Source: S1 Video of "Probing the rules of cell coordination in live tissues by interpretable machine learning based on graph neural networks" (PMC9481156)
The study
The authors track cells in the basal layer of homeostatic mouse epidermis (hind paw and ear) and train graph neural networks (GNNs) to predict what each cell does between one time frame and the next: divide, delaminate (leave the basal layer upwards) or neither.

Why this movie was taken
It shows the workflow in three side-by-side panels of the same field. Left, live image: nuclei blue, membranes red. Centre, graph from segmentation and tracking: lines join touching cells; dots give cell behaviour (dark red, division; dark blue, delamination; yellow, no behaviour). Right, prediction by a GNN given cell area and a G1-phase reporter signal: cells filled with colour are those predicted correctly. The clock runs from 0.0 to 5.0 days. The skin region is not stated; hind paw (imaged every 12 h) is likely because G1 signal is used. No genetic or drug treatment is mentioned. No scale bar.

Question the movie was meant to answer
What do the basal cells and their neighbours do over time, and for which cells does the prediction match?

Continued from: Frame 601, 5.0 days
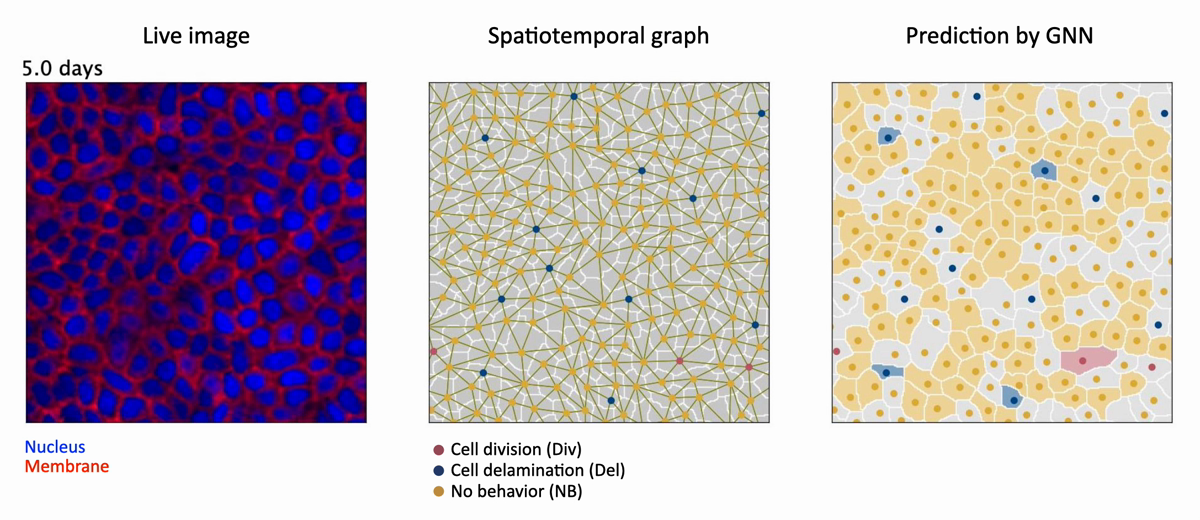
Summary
The basal epidermis renews itself by division and by loss of cells that delaminate to differentiate, while neighbours keep the sheet sealed. Here it stayed essentially continuous for five days, although gains and losses rarely matched in a given half-day. Calls were near balance at day 0, then tipped toward exit (about 31 exits against 9 divisions at 1.0 days). The layer thinned from about 188 cells to 157 at 1.5 days and stayed sparse until 3.5, with survivors about a fifth broader. Turnover was high at 2.5 days (about 25 divisions and 35 exits); the exits look largely real, because their sites lost their nuclei and the cell count changed as the calls predict. The largest division wave was called at 3.5 days (about 43). By 4.0 days it had refilled the sheet to 181 cells and few were due to divide. A smaller burst called at 4.5 days gave way to quiet at 5.0. Over the five days divisions (about 155) nearly balanced exits (about 162). Cells about to divide were about 1.2 times the median area, but size did not fix the timing.

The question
The movie answers this in large part. Most cells are marked for no behaviour in most intervals. Dividers touch sites of cells marked to leave one day earlier about 40% more often than chance, most strongly in the 3.5-day wave, but not half a day earlier. This agrees with earlier imaging in which basal divisions follow net neighbour loss (PMC9729105); it is an association, and does not show cause. Cells are not more likely to leave beside recent dividers, so exit driven by crowding is not supported. The match is clearest for division: about three-quarters overall, and 12 of 13 at 3.0 days. Quiet cells match best at 4.0 days. Only about a quarter of leavers match, best at 4.5 days (six of 10), and these are mostly small cells, as expected if exit becomes readable once the footprint shrinks, about 36 hours before departure in earlier work (PMC9729105). Unmatched cells do not show which wrong outcome was predicted, and the movie cannot separate the contributions of neighbours, area and G1 signal.

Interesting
1. Division calls rose at each half-day from 1.5 to 4.5 days and fell at whole days. This could mean day-night gating, which is known for S phase and mitosis in mouse epidermis (PMC10128966). Confidence is low to moderate: the first day does not fit, 1.5 and 2.0 days barely differ, and depletion of ready cells could alternate too. Image every 2–3 hours across several mice, with shifted light cycles or clock-gene loss.

2. One bean-shaped nucleus, from 4.0 to 5.0 days, lies where two fresh daughters lay at 3.5 and carries about their combined nuclear signal. It could be a binucleate cell after failed cytokinesis, two nuclei pressed together, or one daughter that grew. Its persistence is fairly certain, the cause is not. Use depth stacks, a sharper membrane label and DNA content.

3. Dark pockets with little nuclear signal appear repeatedly: one persists from about 0.5 to 2.5 days, another appears at 2.5 where a cell was marked to leave, and one at 3.0 closes by 3.5. They are probably of mixed origin: departing keratinocytes, unlabelled immune cells or melanocytes. A dark-centred cell at 1.5 days was instead followed by two nuclei, as if it had divided. Identity is a guess. Use depth stacks, caspase reporters and immune or melanocyte markers.

